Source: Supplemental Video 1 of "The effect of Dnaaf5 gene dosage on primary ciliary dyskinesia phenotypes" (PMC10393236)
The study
The authors use CRISPR-Cas9 to make mice carrying a patient missense variant (MIS) or a frameshift null allele of Dnaaf5, a cytoplasmic factor for assembling the dynein motors of motile cilia. They compare allele combinations in airway, brain ventricle, fallopian tube and sperm.

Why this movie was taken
It is the wild-type (WT/WT) member of a set of cilia movies of primary mouse tracheal cells; the others in the set are from MIS/MIS animals. Cells were filmed live at 37 °C with a high-speed video camera on an inverted microscope with phase contrast or Hoffman modulation contrast optics. The image is greyscale, with no fluorescent marker, so contrast comes from the optics alone. Single panel, 640 by 480 pixels, 255 frames. No clock or scale bar is visible in the frames supplied; the frame interval and pixel size are not stated. No label in the frames identifies the structures.

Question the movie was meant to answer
What movement, if any, do the cilia of wild-type tracheal cells show, and is it the same along the ciliated surface?

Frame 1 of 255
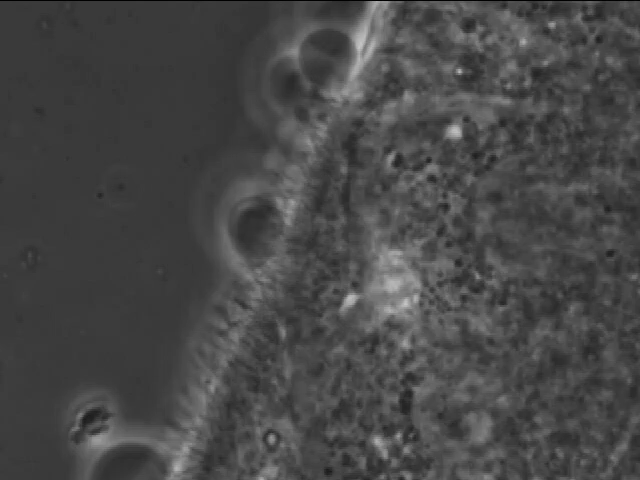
A sheet of mouse tracheal epithelium is seen edge-on, with its apical border facing open medium and multiciliated cells carrying a dense fringe of cilia along it. In motile cilia generally, dynein arms on the nine outer microtubule doublets use ATP to slide neighbouring doublets, and the axoneme's links and base convert that sliding into bending. In the airway, repeated power and recovery strokes, coordinated between neighbours, move mucus. Dnaaf5 acts earlier, in the cytoplasm, helping to assemble the dynein motors before they are delivered to the cilium. These cells have two normal alleles, so their movement is the reference for judging the MIS/MIS cells.

At this moment the fringe is clearest along the lower border, where fine, closely packed shafts project into the medium. It is harder to resolve higher up, where rounded bodies, probably blebs or rounded, shed cells, sit against the border, and near the top the edge looks smooth and may lack cilia or hold them out of focus. The granular tissue behind is probably cell bodies full of vesicles and organelles. One frame cannot show beating: cilia caught mid-stroke and immotile cilia could look alike. The coming frames must show whether the shafts change angle, and whether the resting-looking bodies beside them are pushed.

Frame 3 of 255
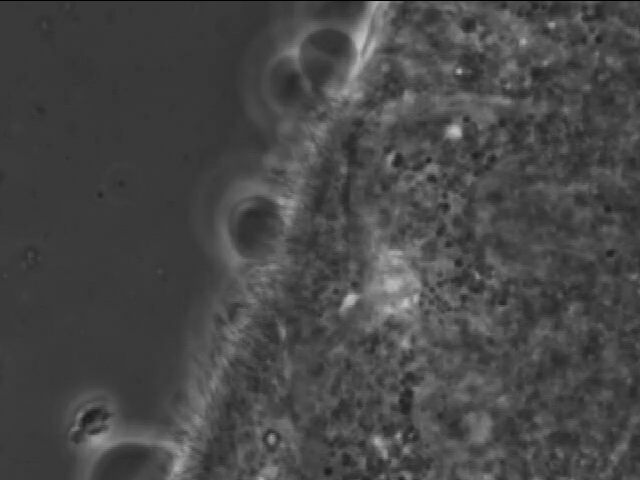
The wild-type cilia are moving: within two frame intervals, shafts in the lower fringe go from splayed, with dark gaps between them, to a more closely aligned, slanted array, and the pattern just below and above the middle rounded body is also redrawn. The granules in the cells behind stay put, so this is not tissue drift. A soft dark speck out in the medium edges only slightly along the border, in a smooth shift unlike the abrupt redrawing of the fringe, which argues against a current simply bending the cilia. Dynein-driven bending is therefore the likely cause, with motors on opposite sides of the axoneme probably active in turn, as in other motile cilia.

The rounded bodies and the nearby clump are not carried off, so they are probably attached. The lower flank of the middle body, straight at frame 1, is rounder by frame 3, so the strokes may already be disturbing it, or may only be covering and uncovering it. The smooth edge near the top shows no comparable change, which fits a lack of in-focus cilia there. This is too brief to show a full cycle, stroke direction or a travelling wave between neighbours.

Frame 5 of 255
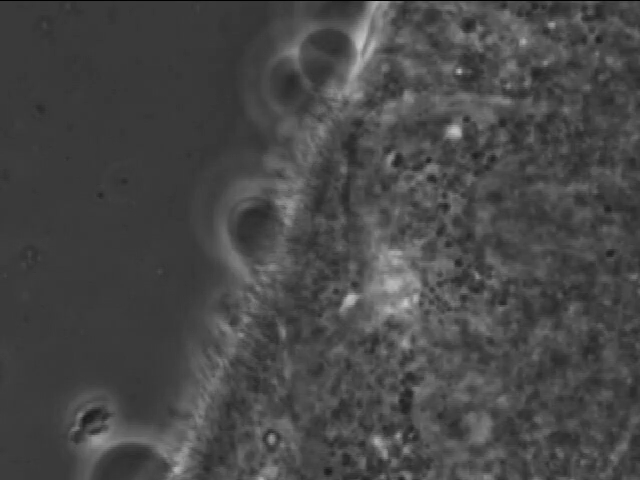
The cilia continue to bend, and different stretches of the border are reshaped differently over the same two intervals. Just below the middle rounded body, the hazy, overlapping shafts seen at frame 3 separate into slanted tufts with ragged outer tips. Above it, the shafts also rearrange and become easier to follow as slanted strands. Neighbouring groups are therefore probably at different points in their strokes, as expected if bending is staggered along the surface, but I cannot yet trace a travelling wave or tell power from recovery stroke.

The body's lower flank again tapers toward the border in a nearly straight edge, as it did at frame 1, while its upper part stays in place. Either the cilia have swung clear and exposed that flank, or they are tugging on a soft, tethered body; the first needs no change in the body itself. The cells behind remain still. The soft dark speck in the medium keeps moving along the border toward the smooth edge, by now about half its own width, while others stay fixed. That is a first hint of flow, though one particle over a few frames cannot exclude Brownian motion.

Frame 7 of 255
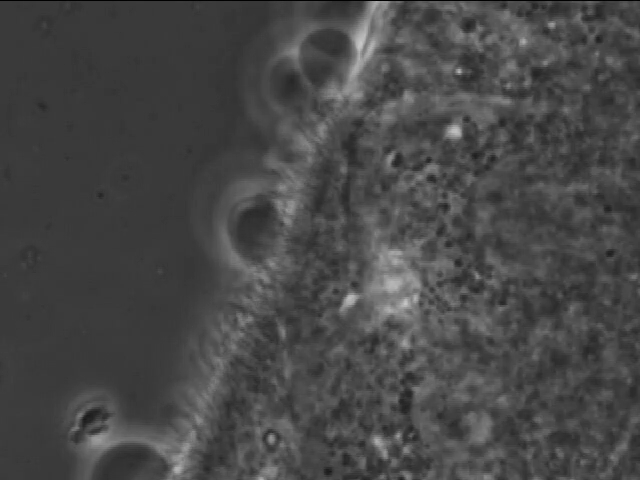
The wild-type cilia keep changing their bend from one frame to the next, which fits continued dynein-driven beating and not a single twitch. Below the middle rounded body, the ragged tufts and dark gap of frame 5 blur together by frame 6, then give way to a more even fringe of slanted shafts by frame 7. Above the body the sequence differs: a bright tuft persists through frame 6, then a darker gap opens beside it. This supports staggered stroke phases along the border, though wave direction and beat frequency remain unresolved.

The body's straight lower flank is rounded again by frame 6 and stays so, while its upper part holds still. A soft, tethered body pulled and then released would do this, but cilia lying along its edge and swinging away could look the same.

Several specks in the medium move the same way, roughly parallel to the border toward the smooth edge, while others stay fixed, perhaps stuck. The clearest one has now gone most of its own width since frame 1 without turning back, which favours flow over Brownian motion.

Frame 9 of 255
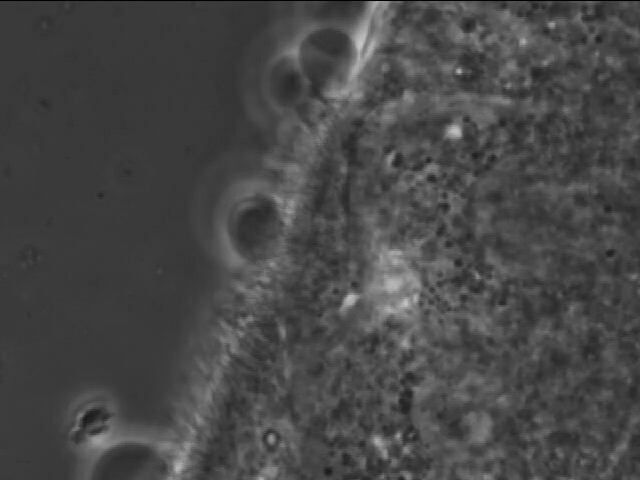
The wild-type cilia go on reshaping the fringe, and the redrawing now reaches close to the upper rounded bodies. There, dark strands become distinct beside their lower flank by frame 9, so active cilia probably extend almost to the start of the smooth edge.

Below the middle body, the fairly even array of frame 7 breaks up again into splayed tufts with dark gaps between them, while just above it the bright tuft and gap soften into haze. Opposite changes on either side of the body again fit staggered strokes. The return of tufts resembles frame 5 and hints at repeated bending, but individual cilia cannot be followed between frames, so this does not measure a beat period.

The middle body stays in place with a rounded lower flank, giving no new sign of tugging. The specks that were moving continue steadily toward the smooth-edge end while others remain fixed. The clearest has travelled about a quarter of the middle body's width in eight frame intervals, parallel to the border, as a steady current along the epithelium would carry it. Its source cannot be told from this alone.

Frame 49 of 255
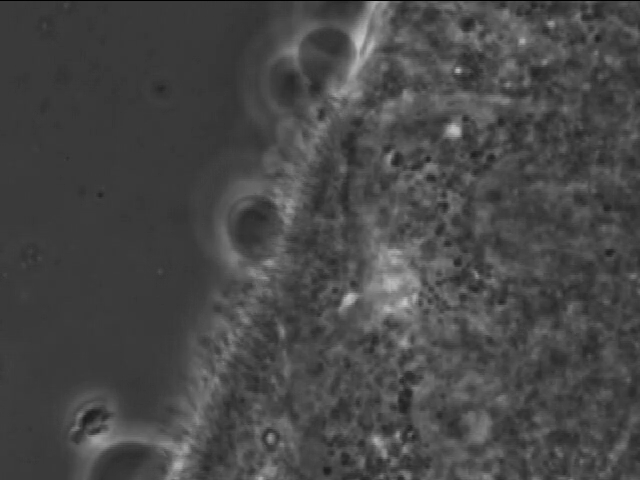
The wild-type cilia sustain their beating over these 40 frames, as continued dynein activity would allow. The fringe is still reshaped from frame to frame on both sides of the middle body and up to the upper bodies. The active stretch has not visibly spread or shrunk, and the smooth edge still shows no in-focus ciliary movement. The cells behind keep their arrangement, with no obvious damage.

The middle body's flank next to the cilia becomes straight and tapered again around frames 43-44, then is rounded by frame 49. The recurrence points to repeated ciliary strokes, although tugging and exposure of that flank remain alternatives. The body has not been carried away, so it is probably tethered.

A soft dark speck once level with the stretch just above the middle body now lies level with the upper bodies. It is probably the same particle, carried toward the smooth-edge end. Such net displacement along the border favours cilia-driven flow over Brownian motion, while the specks that stay fixed are probably stuck or on the optics.

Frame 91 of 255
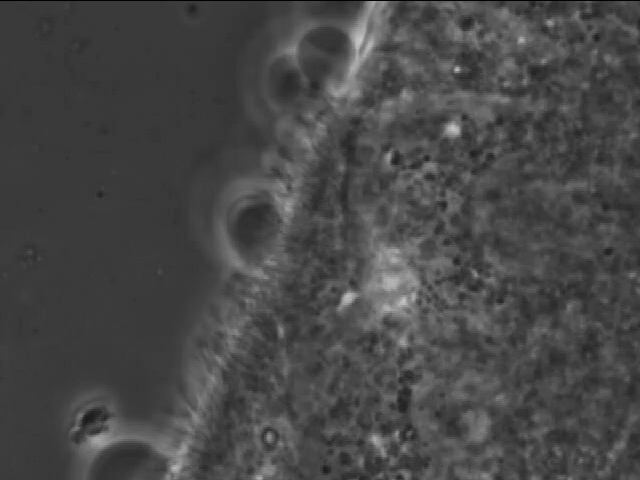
The wild-type epithelium has a steady flow running along it, most simply explained by the beating cilia. The soft dark particle that was level with the upper bodies has now travelled past them toward the smooth-edge end. It moved nearly parallel to the border at an almost constant pace, about a quarter of the middle body's width every eight frames, which argues further against Brownian motion. Other small specks drift the same way. Repeated asymmetric strokes probably drive this, although a general drift of the medium is not excluded.

The cilia still bend on both sides of the middle body and up to the upper bodies, with no sign of arrest. Dark spots in the fringe beneath the upper bodies appear and vanish from frame to frame, as gaps between bending shafts would, or as a trapped granule rocked by them.

The middle body keeps its place on the epithelium and its layered upper rim, and its lower flank still tapers and rounds again, so its tether holds. The cells behind keep their granule pattern, though the whole sheet is creeping very slowly outward into the medium and carries this body with it.

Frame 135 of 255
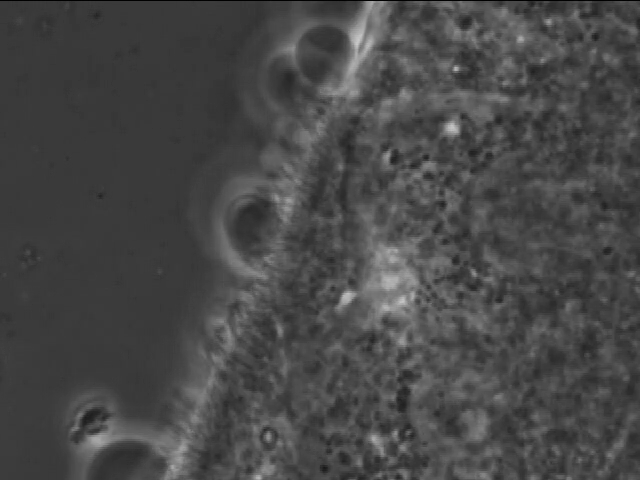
The wild-type cilia continue to beat along the same stretch of border, and their rhythm can now be read from the fringe itself: over frames 1-135 it repeats about every 7.8 frames below the middle body, but about every 6.4 frames between that body and the upper ones. Neighbouring cells therefore run at somewhat different rates and are not locked together. Without the frame interval this cannot become a frequency.

The body beside them follows a similar rhythm. Its lower flank is straight and tapered through frames 127-131, rounded in frames 132-134, and starting to taper again at frame 135. Its rim facing open medium, away from the cilia, also rocks at the ciliary rhythm, by about one percent of the body's width, while the cells behind barely jitter. Cilia covering and uncovering the lower flank cannot explain that, so the strokes probably jostle the body, although passing cilia may add to the flank's apparent change.

The soft dark particle has left the view beyond the smooth edge, as its earlier course predicted, while the fixed specks remain. The middle body keeps its layered rim and its attachment, so its tether still holds. The cells behind keep their arrangement.

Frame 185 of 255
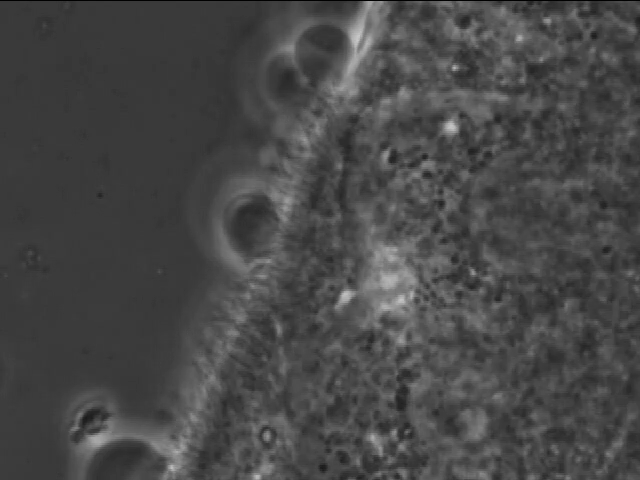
The wild-type cilia keep beating after 50 more frames, in the same active stretch and with no visible fatigue, so their dynein motors probably still have ample ATP. Shafts are redrawn on both sides of the middle body. Between it and the upper bodies, hazy overlapping tufts at frames 177-179 give way to distinct slanted strands by frames 184-185, as expected if cilia there bend through the focal plane at a different phase from those below.

The middle body's lower flank is rounded at frames 179-181, clearly straight and tapered at 182-183, and rounding again by 185. The tapered and rounded phases vary in length from one stroke to the next, as they would if many cilia with slightly different timing push on one body. Its rim facing the open medium keeps rocking too, which supports jostling over mere exposure of the flank.

The body stays tethered, the smooth edge shows no in-focus beating, and the cells behind look intact, so apart from its slow creep the tissue is essentially in a steady state.

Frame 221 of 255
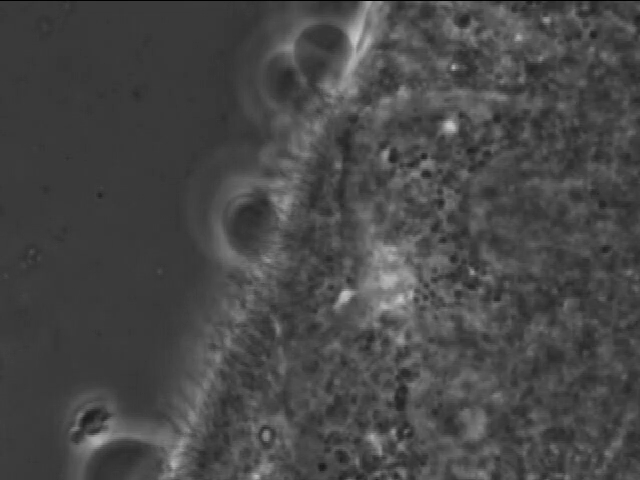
The wild-type cilia remain in a steady beating state, as expected if correctly assembled dyneins keep driving the axonemes. Their active stretch is the same as at frame 185, and the smooth edge still shows no in-focus beating.

The middle body's lower flank is rounded at frame 213, tapers by 215, stays straight through 216-218, and is rounded again from 219 to 221. This return is compatible with a beat of roughly seven to eight frames, although individual cilia still cannot be followed through a complete stroke. The body keeps its attachment and layered rim, so the repeated change is recoverable, as expected for a soft, tethered body jostled by the strokes.

Flow along the border continues. A soft speck that lay level with the middle body at frame 185 has been carried toward the smooth-edge end and now lies between the middle and upper bodies, while the fixed specks remain. Others have entered the view behind it and travel the same way. The cells behind keep their granule pattern, with no visible damage.

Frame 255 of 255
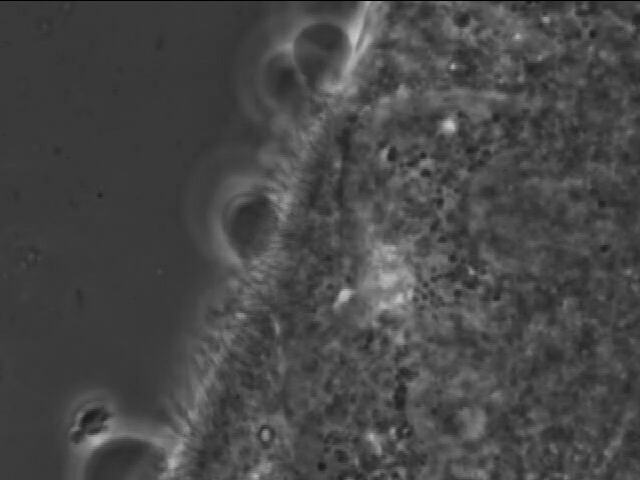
The wild-type cilia beat to the end of the movie with no visible fading, so their dynein motors are probably still assembled and fuelled. The middle body's lower flank is tapered at frames 247-248, rounded through 249-251, then straight and tapered again from 252 to 255. This fits a rhythm of roughly seven to eight frames, while the fringe on both sides is redrawn with different timing. The body's rim facing the medium still rocks with the strokes, so the cilia probably jostle it.

A soft speck between the middle and upper bodies moves farther along the border toward the smooth-edge end. Another, farther from the cilia, travels the same way somewhat more slowly, but specks closest to the fringe are slower still. Flow therefore does not simply weaken with distance from the surface. The attached bodies may slow the fluid beside them, or the specks may lie at different depths, so the speed profile does not by itself identify the cilia as the source.

Movement is sustained but not uniform: neighbouring stretches are out of phase, and the smooth edge shows no in-focus beating. Stroke shape and frequency in hertz remain unresolved, and no single wave direction stands out.

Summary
Wild-type tracheal multiciliated cells kept their cilia beating from frame 1 to 255, with no fading. In motile cilia generally, dynein arms use ATP to slide microtubule doublets, and the axoneme converts sliding into bending. Dnaaf5 (HEATR2) helps assemble these motors in the cytoplasm (PMC4168999), so sustained beating fits normal assembly, though no protein is visible here. The fringe repeats about every 6 to 8 frames. The middle body's flank tapers and rounds at a similar rhythm (127-135, 179-185, 213-221, 247-255), and its opposite rim, facing open medium, rocks too. Suspended specks stream along the border toward the smooth-edge end throughout; the clearest crossed about a quarter of the middle body's width every eight frames and left view soon after frame 91.

The whole sheet also creeps slowly and steadily, by about an eighth of the middle body's width over the movie, mostly outward into the medium, keeping its granule pattern. The middle and upper bodies move with it. This is tens of times slower than the flow, so drift does not explain the ciliary changes.

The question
Wild-type cilia clearly move, along the whole in-focus fringe from the lower border to just beneath the upper bodies. Movement is not identical along the surface. Most of the fringe below the middle body repeats every 7.6-7.8 frames, a short stretch near the clump every 5.8, and the stretch between the middle and upper bodies every 6.4; these differences persist in both halves of the movie. Phase agreement between neighbours is lost within about a quarter of the body's width, and no single wave direction dominates. The smooth edge shows no in-focus beating, but it may lack cilia or hold them out of focus, so it is not evidence of immotile cilia. Stroke shape and frequency in hertz remain unresolved. Mouse airway cilia averaged about 19 Hz at 37 °C in other work (PMC9178357), but that cannot be transferred without the frame interval.

In the companion MIS/MIS movies, the field labelled immotile shows no beat in its fringe, while the partly immotile one beats in one patch, repeating about every 11-12 frames. Neither shows directed streaming of specks. With one field each and unstated frame intervals, this supports a motility difference but does not size it.

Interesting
1. The middle body may be a soft, tethered cell or bleb jostled by cilia, and so a local force gauge. Its rim away from the cilia rocks by about one percent of its width, about ten to twenty times the jitter of the cells behind. Movement of the body is therefore well supported; whether it is pulled by contact or pushed by fluid is not. The separate clump, beyond the visible fringe, trembles at the 5.8-frame rhythm of the cilia nearest it, so force probably reaches it through fluid. Membrane labelling with fast imaging, before and after stopping the cilia, would test this.

2. The sheet creeps while the nearby clump and fixed specks do not. The tissue may be relaxing, or pushed by its own cilia. The shift is clear. That it is real tissue movement is fairly likely if the clump is stuck to the coverslip, but its cause is a guess. Blocking ciliary motility and tracking coverslip-bound beads would test it.

3. The flow is not fastest beside the cilia. Specks nearest the fringe move at roughly half the speed of those about two body widths away, with mixed speeds beyond. Attached bodies could slow the fluid, or specks could lie at different depths. The lack of streaming in the MIS/MIS fields favours a ciliary source, but chamber drift is not excluded. Tracer beads at known depths, with and without beating, would test it.

